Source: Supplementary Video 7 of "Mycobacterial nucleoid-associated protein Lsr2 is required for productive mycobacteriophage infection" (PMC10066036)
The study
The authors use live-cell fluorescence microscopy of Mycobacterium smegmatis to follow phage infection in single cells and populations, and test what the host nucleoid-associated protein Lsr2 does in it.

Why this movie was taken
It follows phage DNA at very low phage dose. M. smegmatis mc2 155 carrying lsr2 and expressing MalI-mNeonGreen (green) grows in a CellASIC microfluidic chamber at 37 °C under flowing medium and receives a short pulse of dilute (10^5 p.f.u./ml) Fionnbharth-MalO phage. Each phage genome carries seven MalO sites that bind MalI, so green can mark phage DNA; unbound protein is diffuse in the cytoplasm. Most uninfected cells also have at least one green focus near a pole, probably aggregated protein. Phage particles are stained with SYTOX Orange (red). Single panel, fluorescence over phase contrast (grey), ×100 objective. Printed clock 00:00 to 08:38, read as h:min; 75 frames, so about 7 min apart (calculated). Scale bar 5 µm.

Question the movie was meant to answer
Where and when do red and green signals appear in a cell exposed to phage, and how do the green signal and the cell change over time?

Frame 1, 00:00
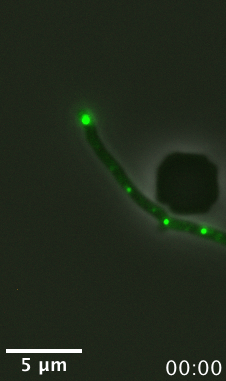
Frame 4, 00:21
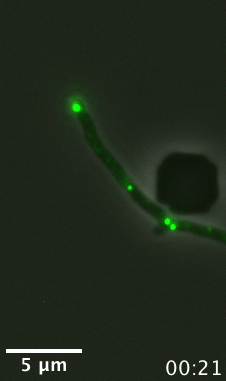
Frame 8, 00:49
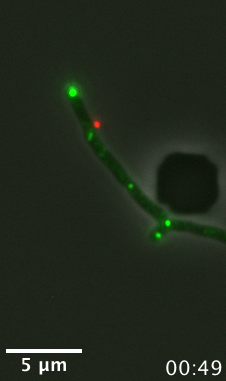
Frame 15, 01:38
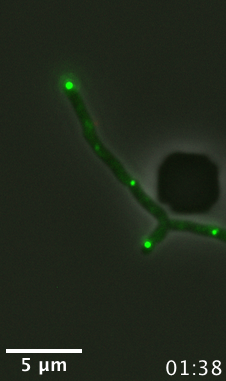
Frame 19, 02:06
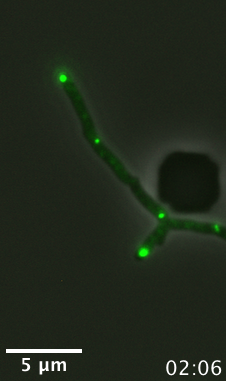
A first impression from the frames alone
One docked phage coincides with SYTOX Orange filling a whole compartment and a reversible growth pause. Seen: one particle docks by frame 7. From frame 9 patchy dye fills the host but stops at the mid-rod MalI focus and spares the polar cap. The particle stays bright while the cell fills. The notes measured about 0.1 µm of shortening and roughly 20 min without net growth, while the neighbour kept growing. The host then elongates and supports a full infection. Established: intact cells normally exclude SYTOX dyes, and one virion carries little dye compared with a stained nucleoid. Inference: DNA delivery by one phage (or an unresolved cluster) may open a leak large enough to admit dye and cost turgor, which the host survives. The background does not mention such a leak. Dye left from the pulse is the probable source, so fading does not prove resealing.

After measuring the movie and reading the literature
Phage entry stains and stalls its host
As phage DNA entered one mycobacterium, a DNA dye that living cells normally keep out filled just that cell, which shrank slightly and stopped growing for about 20 minutes before recovering; in three more filled cells growth also stopped, but none recovered fully, and whether the cell truly became leaky is untested.

The tests that would settle the cause are absent: no phage-free dye pulse, second excluded dye, or measure of voltage or turgor. What follows separates what is seen from what is inferred.

Seen, in one cell. A red particle docks by 00:42. Green, marking entered phage DNA, rises beside it at frame 8 while the cell is still unstained. At frame 9 red fills that cell, from mean 0.5 to 11.7 and a peak of 14.8, while its sister stays near zero. The stain stops near a mid-rod focus that later proves to be a cell boundary. The tip, advancing 0.20 µm per frame, retracts 0.11 µm, regains its length at frame 12 and resumes at 0.14. A neighbouring branch never pauses and focus is steady. The cell then makes phage and bursts.

Repeats. Filling appears in 3 of 5 other movies: S9 and S11 clearly, S8 weakly. Growth stopped around filling in 4 of 4 filled cells measured, including the main one. Against a special link, two phage-bearing cells with no fill seen or measured also stopped. Against reversibility, only 1 of 4 filled cells regained near-normal growth; one resumed slowly and two did not.

Inferred. A brief leak at entry would explain both stain and retraction. The cell gains about 16,400 units; the particle loses about 4,700, and its whole measured signal is only about 11,000. But my first photometry understated the loss, and the particle fades faster than typical S8 foci, as expected if dye moves in with the DNA. Clipping and quenching in the capsid could narrow the gap further. The stock was washed four times, so free dye should be scarce, and D29-infected cells in bulk show no early depolarisation. I give a leak 40% and dye carried by phage DNA 35%. The particle is over ten times brighter than the dimmest S8 foci, if display settings match, so 'one phage' is insecure. Particle and cell lose red together from frame 11, which fits washout; resealing is not shown.

The paper prints the filled cell in Fig. 4c as 'Ejection' and plots early mean cellular red in Extended Data Fig. 5E, but does not discuss filling or the growth pause. Nearest opened papers describe later pores, depolarisation or dye uptake on the way to death. What is left as new is one cell's compartment-limited stain with a small, recovered retraction.

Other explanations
1. Dye carried in on stained phage DNA and passed to the host nucleoid, no leak: 35%. For: right compartment and timing; the particle loses about 44% and faster than typical S8 fading. Against: host gain is about 3.5 times that loss, needing self-quenched dye in the capsid or unresolved extra virions. Growth arrest would then come from infection itself, as phage-bearing cells without seen fill also stop.
2. Particle is a clump or dye-loaded debris that doses or injures the cell locally: 20%. For: at 7,659 (clipped) it is over 10 times the dimmest S8 foci (344-661) if display settings match. Against: fills recur beside many foci in S9 and S11. It can combine with the leak or with rival 1.
3. Drift, focus, light damage, bleed-through or mCherry: under 5%. Neighbour keeps growing, sister stays dark, red-green correlation inside the fill is 0.14, and the red fades by frame 16.
Clearing: particle and host both start falling steeply at frame 11-12 (x0.40 and x0.62). In S11 red pixels fall from 8,208 to 2,503 in one step and the filled cell clears by about frame 40. Washout at the end of the pulse fits; resealing is not shown.

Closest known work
Nearest opened: PMC9113562, D29 in M. smegmatis: tail penetration and membrane blebs by EM, pores at 2 h, DiBAC4 depolarisation that first falls then rises from about 3 h. Same host and theme; differs in phage, fixed or population data, no dye fill of one compartment at entry, no growth record. Its early time course speaks against a lasting early depolarisation.
PMC13484751 (short text opened), D29: propidium iodide uptake, from 'envelope permeabilization to loss of viability'. Same dye-entry idea, but leading to death.
PMC10066036 (source, opened): prints the filled cell, does not discuss it.
Not opened, search text only: PMC3871697 (T5 ejection in suspended membranes); PMC4557362 (SYTOX Orange binding kinetics).
From memory, untested: single-cell lambda ejection with a cyanine dye passing from capsid to cell; transient depolarisation and potassium loss at coliphage DNA entry.
Left as new: in one mycobacterial cell, compartment-limited SYTOX fill together with a small retraction and recovery; no report found in the searches.

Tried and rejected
Photometry in a check overlapped the cell; replaced by a check, which weakened the leak argument. 'Focus loss equals ordinary fading' withdrawn. Drift and focus excluded by pillar registration; global red change excluded (R-B 4.65-4.77 in frames 6-15). S8 was first read as a near-unfilled control; measured, it fills weakly and its tips stop. S10 and S5 not counted: dense surface foci hide the interior. Discarded: septum tracking after frame 17; S9 length values, whose septum pick jumps, and tip values from frame 19; S9 pillar correction, which gave 2 px jumps at frames 4 and 14, so raw tips are used there. Branch-tip script failed once and was redone. Growth in S11 not measured.

